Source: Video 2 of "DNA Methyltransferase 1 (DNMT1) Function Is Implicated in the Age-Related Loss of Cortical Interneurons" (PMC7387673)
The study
The authors examine what the DNA methyltransferase DNMT1 does in ageing cortical interneurons of mice. In cultured cells they deplete Dnmt1 with siRNA and look at endosomes and lysosomes.

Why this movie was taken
It is a control for live imaging of endosomal transport. A cultured cerebellar granule (CB) cell received control siRNA ("Ctrl siR") and a CD63-GFP overexpression plasmid ("CD63 OE"). CD63-GFP, shown in grey, labels endosomal structures; the paper measures them in neurite-like processes. There is one panel. The methods describe z-stacks through the whole cell, 40x with apotome, shown as maximum projections. There are 5 frames, one every 5 min, from "Start" to "20 min". Scale bar 10 µm. No label says which end of the process leads to the cell body.

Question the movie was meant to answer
Do CD63-GFP structures move along the processes of control cells, and if so in which direction and how fast?

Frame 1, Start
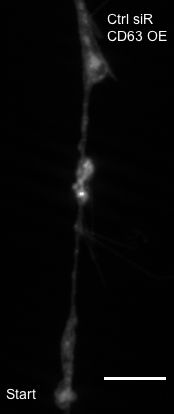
The cell holds its CD63-bearing membranes in a long, thin process, where they are concentrated in a few swellings rather than spread evenly. CD63 is a tetraspanin of late endosomes, multivesicular bodies and lysosomes, with some at the plasma membrane. In neurons generally, kinesins carry such organelles toward microtubule plus ends and dynein carries them toward minus ends, in axons usually back to the soma, where mature lysosomes do most of the degradation. Cargo often switches direction or pauses, especially in varicosities. This control cell, with DNMT1 presumably intact, should show the baseline against which Dnmt1 depletion is judged.

At the start, the richest store is a swelling about 7 µm long midway along the visible process: a broad, lumpy lobe joined by a narrow neck to a compact spot roughly 1 µm across, by far the strongest CD63-GFP signal. That spot is probably a cluster of endosomes or one large multivesicular body, too tightly packed to resolve. Weaker CD63-GFP fills the thin shaft and outlines fine filopodium-like side branches, suggesting that some overexpressed protein sits in the plasma membrane. Other swellings lie toward both ends, but none is clearly the soma, so movement cannot yet be called anterograde or retrograde. One frame says nothing about motion.

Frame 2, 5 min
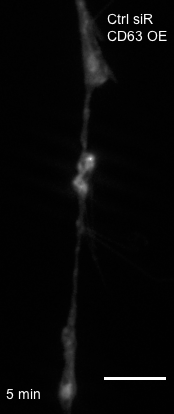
The control cell rearranges CD63-bearing membrane within its middle swelling and slides material toward the triangular swelling. The compact spot is gone from the lobe nearer the side branches, and a similar but smaller one now sits about 6 µm away, at the far edge of the other lobe. If this is one cluster, it crossed the neck at a net 0.02 µm/s, far below the 1–2 µm/s of moving RAB7 and LAMP1 organelles in mouse axons (PMC9718525), so it would have run briefly and paused.

Two things favour one cluster dispersing while another gathered. The receiving lobe already held a moderately rich patch, and the new cluster lies where that patch would be once the swelling's own shift of about 1 µm is allowed for. The CD63 totals also argue against a one-way transfer: the donor lobe lost only a few per cent and the receiving lobe gained nothing, although the spot held roughly 15% of its lobe's signal.

On the thin link, two small CD63-bearing bulges advanced the same way, by about 1.9 µm nearer the triangular swelling and 0.5–1 µm nearer the middle one, while the triangular swelling itself stayed put. Such slow shared movement looks like bulk flow or sliding of the process contents, at least as much as endosomes running singly. With the soma unidentified, anterograde or retrograde remains open.

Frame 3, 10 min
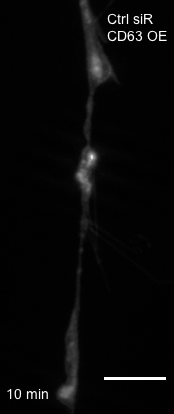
The brightest CD63-bearing cluster has now stayed in one place, at the edge of its lobe nearest the triangular swelling. Its net shift is well under 1 µm, no more than the process itself moved, so it shows no clear net transport over these 5 min, though a return excursion between frames would be missed. The cluster has become stronger and slightly elongated, with a tail of membrane behind it. Endosomes are probably gathering or stacking there, which again favours local gathering over a single run across the neck.

The material around it is still sliding. The swelling moved another 0.6 µm or so toward the triangular swelling as its neck filled in, and both bulges on the link advanced again, by about 0.8 µm for the nearer one and roughly 2 µm for the other, which has broadened. Flow of membrane and cytoplasm, or cytoskeletal tension, could carry endosomes passively in this way.

Elsewhere, CD63 is more concentrated within the triangular swelling, the bulb at the opposite end bulges sideways, and a small bead now stands apart from the branch point on the side toward that bulb. Control cargo can therefore dwell for minutes while its surroundings move.

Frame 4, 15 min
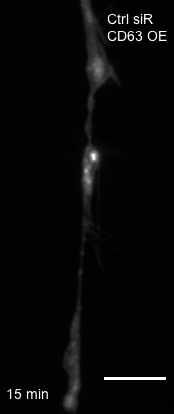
The control cell keeps its main CD63-bearing cluster docked at the same edge of the middle swelling while adding to it or packing it more tightly. Its net shift is about 0.3 µm, mostly sideways and similar to the process's own drift, so it has now been in place at three successive time points, 10 min in all. Its intense core is broader and lumpy, about 0.75 µm² against 0.5 µm² before, and the trailing membrane seen at 10 min has largely gone. Neighbouring endosomes have probably joined the cluster, by tethering or fusion that this resolution cannot separate.

In the other lobe, a small CD63 punctum now stands out about 2.6 µm from the cluster. It could be newly gathered membrane or an arrival, so it gives no reliable speed.

Along the link, the sliding toward the triangular swelling has slowed: the nearer bulge advanced about 0.6 µm and the other scarcely moved. Beyond the branch point, two small CD63 beads moved 0.5–0.6 µm the opposite way, toward the far bulb, while the next bead moved less. Movement along this one process is therefore not all in one direction.

The middle swelling lost its side bump and became a smoother spindle. The far bulb lost its sideways bulge as its CD63-rich centre moved outward by 1–2 µm, and a new side bulge formed on the wide segment next to it.

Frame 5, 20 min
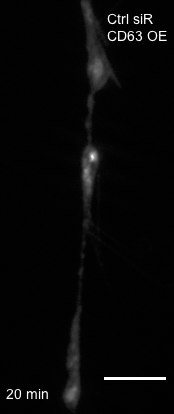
The control cell still holds its main CD63-bearing cluster at the same edge of the middle swelling, now for four time points spanning 15 min. Its latest net shift is only 0.1–0.2 µm, within the process's own drift. The cluster's intense core has shrunk and its signal is down by about 9%, but the whole process has faded by about 7% over the same 5 min, so bleaching or slight defocus explains most of the change. The same applies to the punctum in the other lobe, which has blurred into a diffuse patch. There is no clear sign that endosomes are leaving.

The process keeps remodelling: the swelling becomes a smoother teardrop, the link thins between its beads, the side bulge beside the far bulb mostly withdraws, and the bulb's CD63-rich centre moves back by about 1 µm.

The bulges on the link have almost stopped. Over 20 min each has advanced 3–4 µm toward the triangular swelling, about 0.2 µm/min on average, much slower than motor-driven runs elsewhere. The two small beads beyond the branch point crept a further 0.5–0.6 µm toward the far bulb, again with the branch point fixed. These slow movements, plus prolonged retention of the main cluster, are what the movie shows most securely. Sampling every 5 min cannot establish instantaneous speed, and without an identified soma, anterograde or retrograde stays unresolved.

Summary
This control cell stores CD63-bearing late endosomes and lysosomes in swellings along a thin process. In neurons generally, kinesin and dynein move these organelles along microtubules, with pauses. At Start, the richest cluster lay in the middle swelling, in the lobe nearer the side branches. By 5 min that cluster was gone and a similar, smaller one lay about 6 µm away, at the edge nearest the triangular swelling. The receiving lobe already held a rich patch there, and neither lobe gained or lost CD63 as a one-way transfer would require, so one cluster probably dispersed while another gathered.

From 5 to 20 min the new cluster stayed at that edge. It grew until 15 min; its later decline mostly matches the fading of the whole process. Meanwhile the middle swelling slid about 1.6 µm toward the triangular swelling in the first 10 min and changed from two lobes into a smooth teardrop. Two small bulges on the link between them advanced 3–4 µm the same way, slowing to a near stop. Late on, two beads beyond the branch point crept about 1 µm toward the far bulb, which itself bulged, moved outward and drew back. Membrane tension or cytoplasmic flow could drive much of this. Whether Dnmt1 depletion changes any of it cannot be judged here.

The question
Yes, CD63-bearing structures move, but slowly and in both directions along the process. The best-supported movement is that of the two link bulges: 3–4 µm toward the triangular swelling in 20 min, about 0.2 µm/min (0.003 µm/s) on average, and fastest in the first 10 min. Two small beads moved the opposite way, at about 0.1 µm/min between 10 and 20 min. RAB7 and LAMP1 organelles in mouse axons move at 1–2 µm/s (PMC9718525), so these may be passive displacements or averages that hide brief runs, pauses and reversals. The apparent 6 µm jump of the main cluster (0.02 µm/s if one object) is weaker evidence, because no intermediate position was captured and the lobes' CD63 totals do not support a transfer. Without an identified soma or known microtubule polarity, neither direction can be called anterograde or retrograde. One process cannot establish how control cells behave, although the study's other control movie also keeps the strong cluster near its process tip in place, shifting about 1 µm in 20 min.

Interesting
1. The cluster dwells off-axis, beside the swelling's narrow exit, for 15 min. It may be tethered, or too bulky for the narrow shaft. Lysosome-filled swellings in JIP3-deficient human neurons sit where microtubules are locally disorganised, and low-dose taxol releases lysosomes there (PMC8748971); a similar local fault is a guess here. I am confident of the retention, not its cause. Imaging every second with labelled microtubules and actin, then perturbing each, would test this.

2. The link bulges and the middle swelling move together toward the triangular swelling while that swelling and the wide segment near the far bulb stay put. This suggests local flow or contraction carrying several structures at once. Confidence is high for the movement, low for the mechanism. A cytosolic fill with a membrane marker, plus myosin II inhibition, would separate contraction from flow; untransfected or mock-treated cells would test for stress.

3. CD63 forms a strong central focus in the triangular swelling at Start, spreads out by 5 min, is focused again at 10 min and then weakens. Local endosomes may gather and disperse repeatedly, or focus may vary. Confidence is low. Photoactivatable CD63 would reveal arrivals, and LysoTracker would show whether the focus is acidic.

